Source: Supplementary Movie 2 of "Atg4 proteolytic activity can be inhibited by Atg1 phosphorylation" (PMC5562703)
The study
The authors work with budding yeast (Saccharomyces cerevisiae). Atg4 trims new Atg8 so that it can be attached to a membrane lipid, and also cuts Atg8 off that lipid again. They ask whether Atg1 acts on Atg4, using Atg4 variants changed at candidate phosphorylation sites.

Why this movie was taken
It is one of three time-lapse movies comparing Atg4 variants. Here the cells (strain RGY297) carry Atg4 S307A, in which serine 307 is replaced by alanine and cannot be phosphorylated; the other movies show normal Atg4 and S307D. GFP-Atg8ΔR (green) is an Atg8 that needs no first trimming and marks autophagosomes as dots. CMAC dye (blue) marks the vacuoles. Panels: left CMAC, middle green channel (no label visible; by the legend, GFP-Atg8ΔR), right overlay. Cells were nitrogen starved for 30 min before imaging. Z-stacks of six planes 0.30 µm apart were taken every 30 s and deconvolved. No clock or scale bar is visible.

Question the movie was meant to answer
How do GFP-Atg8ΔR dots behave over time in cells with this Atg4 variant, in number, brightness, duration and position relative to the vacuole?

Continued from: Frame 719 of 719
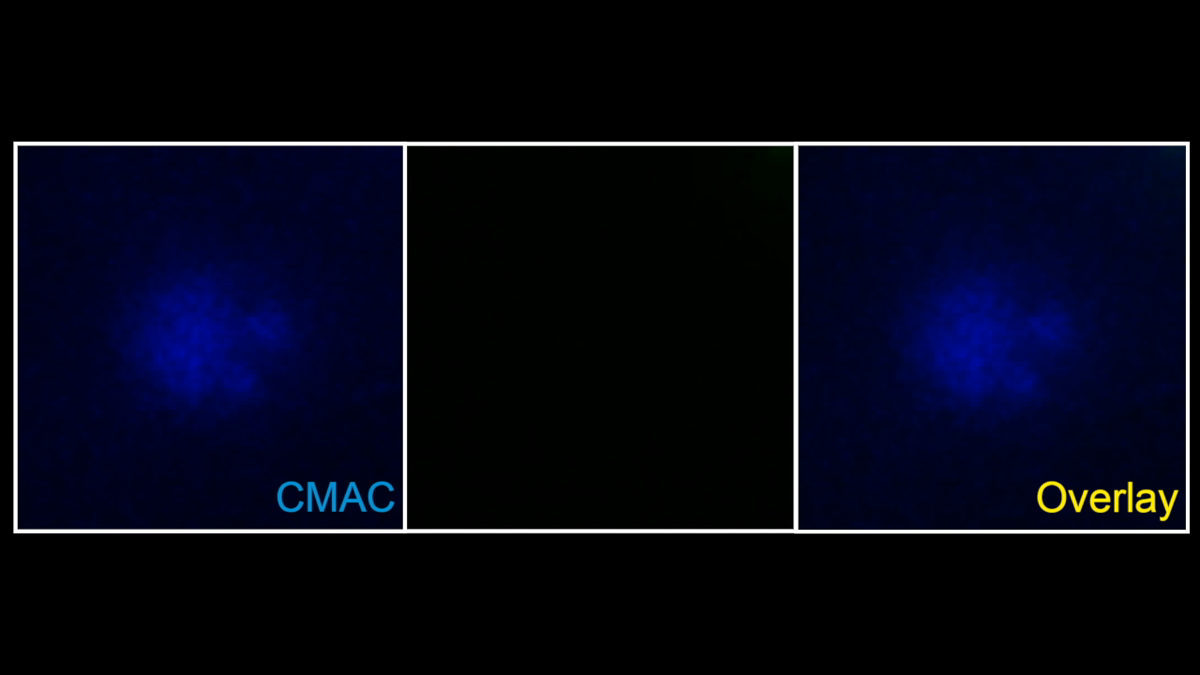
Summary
Nitrogen starvation normally activates Atg1 at an assembly site beside the vacuole, where lipid-linked Atg8 supports growth of a membrane cup. Atg4 later cuts Atg8 off, and the closed autophagosome fuses with the vacuole. GFP-Atg8ΔR bypasses Atg4's first trimming, so this movie mainly probes the later cut.

Each image is held for about 15 movie frames, so the movie contains 48 images, about 24 minutes if each is one 30 s acquisition. The Atg4 S307A cell held one intense Atg8 dot on the vacuole for the first 7 minutes (frames 1 to about 210), apart from one brief dip, often with a faint patch or loop suggesting attached membrane. Only dim haze remained at frames 213–241, but a compact dot was back by 257. It declined steadily and was nearly lost by 331, was back by 361, and persisted past 619 despite close approaches to the vacuole. It was gone by 661. The vacuole lobes repeatedly moved, overlapped and separated, then blurred by the end. These shifts suggest that movement in depth contributed to the losses. No autophagosome was seen fusing with the vacuole.

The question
This movie answers the question partly. With Atg4 S307A, one dominant Atg8 dot was usually present, accompanied early by fainter dots, rings or patches (frames 1, 107). It saturated the display until about frame 151, was nearly absent at 229, and was clearly dimmer at 483. It sat against the vacuole margin at first and later mostly just outside it (483). Its long presence argues against wholesale premature stripping of Atg8. Its lifetime cannot be measured: two losses reversed (213–271, 331–391), and the last accompanied vacuole blurring. In the matching movie of one cell with normal Atg4, a bright dot also lay on the vacuole. Two or more dots were visible at times, and the last faded away over a sharply focused vacuole by about 13 minutes. One cell of each cannot show whether serine 307 matters; that needs many tracked cells, including S307D, which was not examined here.

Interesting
A faint loop extended from the dot (151, 271), and two touching puncta appeared before 559. The dot could be an assembly site at the edge of a growing membrane. Confidence is moderate for associated membrane, low for growth. Imaging Atg8 with Atg2 or Atg9 at higher resolution, or correlative electron microscopy, would test this.

A weak Atg8 ring of constant size was present in every image from 107 to about 467, moving among the lobes. It lost over half its signal in 11 minutes, then vanished within about 1.5 minutes while the dot stayed. It is probably one vesicle losing Atg8, or an autophagic body breaking down. Confidence is moderate for one vesicle, low for its location; a vacuole membrane marker such as Vph1-mCherry would help.

A CMAC-positive speck accompanied the dot at intervals (213–423). It could be a small vacuolar compartment contacting the assembly site. It was bright when GFP was nearly lost (241), so signal crossover is unlikely, but overlap in depth is possible. Confidence is low.

The vacuole interior never gained GFP and ended no brighter than its surroundings, whereas GFP filled the vacuole of the normal-Atg4 cell from the first image, at two to four times the surroundings. Less Atg8 may have been delivered with S307A, or the cells may differ in display range and history. Confidence is high for the absence, low for its cause. GFP-release blots and counting autophagic bodies in *pep4Δ* cells could distinguish these.

